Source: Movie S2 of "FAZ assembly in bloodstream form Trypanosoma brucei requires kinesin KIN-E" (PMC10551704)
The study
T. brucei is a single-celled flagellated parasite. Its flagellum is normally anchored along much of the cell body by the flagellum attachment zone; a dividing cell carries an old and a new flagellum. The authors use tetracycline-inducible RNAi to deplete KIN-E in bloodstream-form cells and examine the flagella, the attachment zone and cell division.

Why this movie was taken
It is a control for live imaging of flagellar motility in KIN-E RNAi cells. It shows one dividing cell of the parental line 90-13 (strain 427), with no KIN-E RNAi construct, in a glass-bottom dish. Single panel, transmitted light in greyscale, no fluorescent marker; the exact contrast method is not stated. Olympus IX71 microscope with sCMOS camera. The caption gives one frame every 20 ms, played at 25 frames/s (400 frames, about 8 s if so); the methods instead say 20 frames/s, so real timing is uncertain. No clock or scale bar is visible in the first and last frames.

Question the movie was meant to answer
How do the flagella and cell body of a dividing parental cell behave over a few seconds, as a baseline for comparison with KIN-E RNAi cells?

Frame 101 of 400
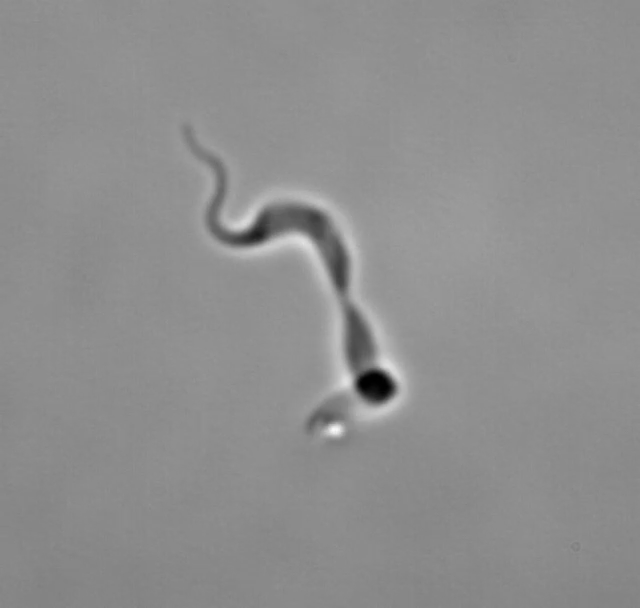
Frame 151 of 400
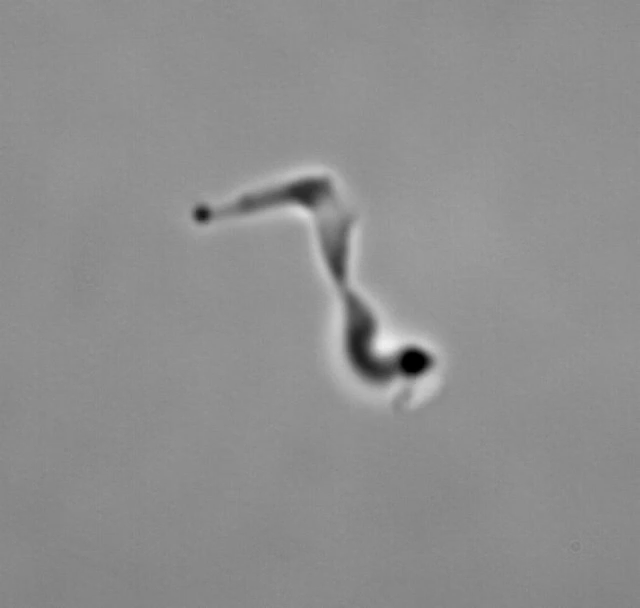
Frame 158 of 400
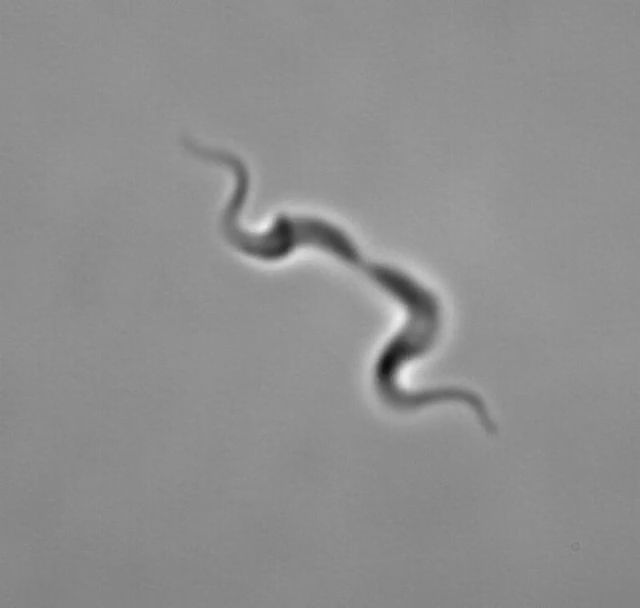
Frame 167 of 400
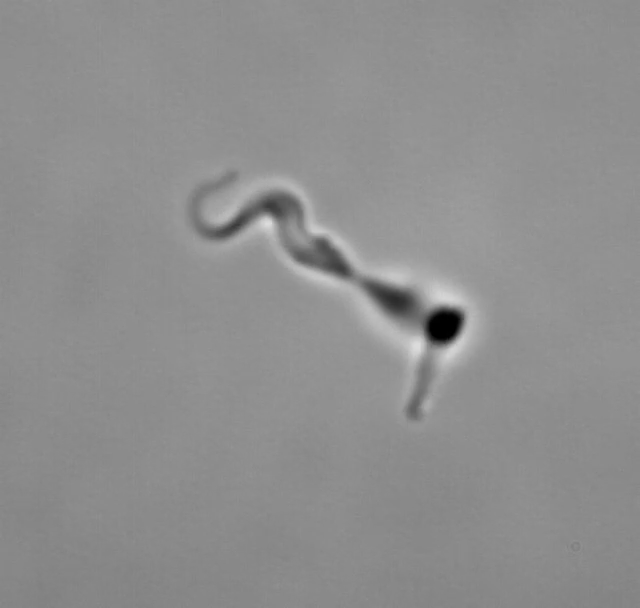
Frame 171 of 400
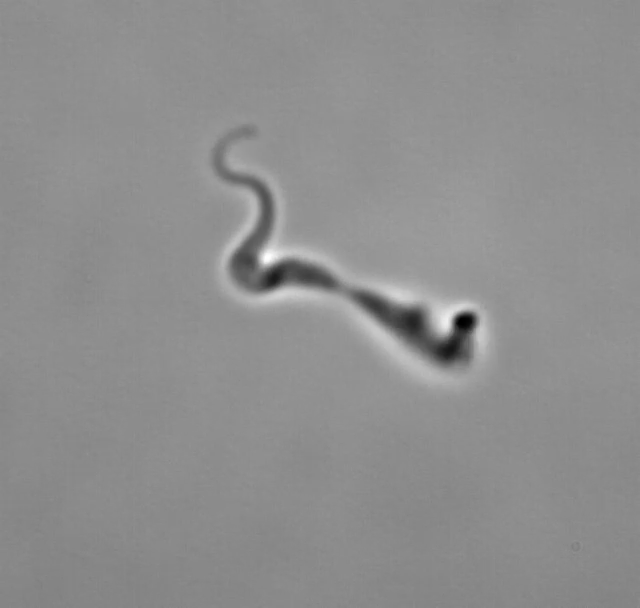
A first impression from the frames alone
Both joined daughters apparently sustain slow base-to-tip waves instead of the usual tip-to-base beat. Frames: bends appear beyond the bridge, move along the thick body, enter the slender anterior and run off the tip (for example frames 167-180 and 274-290), recurring about every 11-20 frames in both halves. Known: forward-swimming trypanosomes use tip-to-base waves; base-to-tip beats are linked to reorientation and backward motion, and were sustained only under mechanical resistance in other work (PMC3499580). Inference: two daughters joined at their posterior ends may load each other and hold both axonemes in this mode, each pushing toward the bridge. If so, wave direction could set whether the bridge is pulled or compressed. The main rival is aliasing: at 20 frames/s a tip-to-base beat near 18 Hz could look like a slow outward wave, although mostly sharp outlines favour slow motion if exposures were not very short.

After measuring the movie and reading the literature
Joined trypanosome daughters send waves outward, base to tip
In one normal dividing trypanosome, filmed while its two daughters were still joined at their rear ends, traceable bends in both halves ran almost always from the join towards the free tips, the opposite of the usual forward-swimming beat but a mode trypanosomes are already known to use.

Three tests that the wider claim needs could not be run: high-speed recording, comparison with separated cells, and any measure of force on the bridge. What follows concerns one joined pair.

A dividing bloodstream trypanosome ends as two daughters joined rear to rear by a bridge (PMC4159584). The flagellum usually drives the cell forward with waves from free tip to base. In Movie S2 both halves appear to do the reverse.

I traced the midline and measured curvature outward from the bridge. Bends arise about 60 px from the bridge, travel along the thick body and leave by the slender tip. At a two-frame lag, one half gave 275 outward and 8 inward shifts of 291, the other 209 and 15 of 235. Reversing time inverted the result and shuffling frames abolished it. With a symmetric tracker, 57 of 68 and 42 of 56 bends moved clearly outward and none clearly inward; no inward run exceeded three frames. Raw frames agree. However, 61 and 127 of 399 steps could not be traced, so brief reversals may be missed.

The main threat is undersampling. The caption says 20 ms per frame, Methods 20 frames/s. At 20 ms a disguised forward beat would need about 46 Hz, against 18.3 Hz published. At 20 frames/s an 18.5 Hz beat would fit. Two flagella would then have to stay just below the frame rate throughout, and successive shapes match closely (0.95) without the expected roll. I put real reversal at about 85%.

The mode is known. T. brucei can beat base to tip at about 5 Hz in open space, and over half of T. evansi swam persistently backwards in serum (PMC4752354). Another study found sustained reversal in T. brucei only under confinement (PMC3499580). So mutual loading is not needed to explain this pair; strain in the dish would serve as well.

The mechanical claim is untested. The bridge stays nearly straight (median 174 degrees), which neither proves nor excludes compression. The single-cell movie gave no consistent direction (64 outward, 58 inward), but its tracing is too poor to serve as a control. Two RNAi movies offer only suggestive frames.

The source passages, Figure 3 and supplements I read do not report wave direction. I found no paper reporting it for joined daughters; one says movement during daughter separation needs further study (PMC3116898). What is left as new is the setting, seen in one pair.

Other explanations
1. Aliased tip-to-base beat, about 0.1. At 20 ms it needs about 46 Hz against the published 18.3 +/- 2.5 Hz, so effectively excluded if the caption is right. At 20 frames/s, about 18.5 Hz would fit, so not strictly excluded. Against: both flagella would have to stay just below the frame rate without a crossing, yet no inward run exceeds 3 frames; and a forward beat rolls the cell about 50 degrees, which should break frame-to-frame continuity unless the join blocks rolling. Sharp outlines do not decide: exposure is unknown and S1 shows sharp frames with large jumps.
2. Uneven frame intervals, about 0.1, affecting speed rather than direction. Change in the two halves is correlated at lag 0 (r = 0.40), but wave speeds are not (Spearman 0.03); mechanical coupling fits as well.
3. Strain from dish, light or low energy as the cause of the mode, about 0.4; untested.
4. Mutual loading as the cause, about 0.2; untested. The remainder of the cause is unassigned.
5. Tracing error or passive sweeping, under 0.03: raw frames agree, and time-reversal and shuffled controls behave.

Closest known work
Nearest: PMC4752354 (opened). T. brucei base-to-tip beats averaging 5 Hz swim backwards in an obstacle-free area; over half of T. evansi swim persistently backwards in serum, one cell for more than 16 s with blood cells present. Same: slow or sustained reversal without added load. Left as new: both flagella of one joined dividing pair doing so.
PMC3499580 (opened): reversal in bloodstream T. brucei, sustained only under confinement, 13.1 Hz, hook-like. Differs: single cells, faster.
PMC9536576 (opened): reverse dwell 0.21-0.52 s in FLAM3/LC2 lines. Differs: brief, mutants.
PMC4159584 (opened): the same late stage, daughters joined posterior to posterior by a bridge; wave direction not in passages read.
PMC3116898 (opened): says motility as daughters resolve needs further study.
PMC1579245, PMC5308837: search results only.

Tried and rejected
S1 kymograph: no coherent bands. S1 drift: no consistent direction (64/58 and 34/50); tracing too poor to call it a negative control.
First bend tracker: search window wider outward than inward; replaced by a symmetric one, which lowered T from 62 of 65 to 57 of 68.
Image-overlap decay: S2 recovers to 0.62 at lag 13, S1 does not; says nothing on direction.
Shared-clock test: failed on missing values, repaired, ambiguous.
Autocorrelation crashed in a check, rerun in a check: weak peaks at 13-15 frames.
S4 (frames 1-16, 200-215, 286-301, 400-415) and S3 (1-16, 150-165) viewed: overlapping flagella, direction not scored; hooks running tipwards suggested in S4 405-409 and S3 160-162.
No movie container or timestamps in the sandbox.

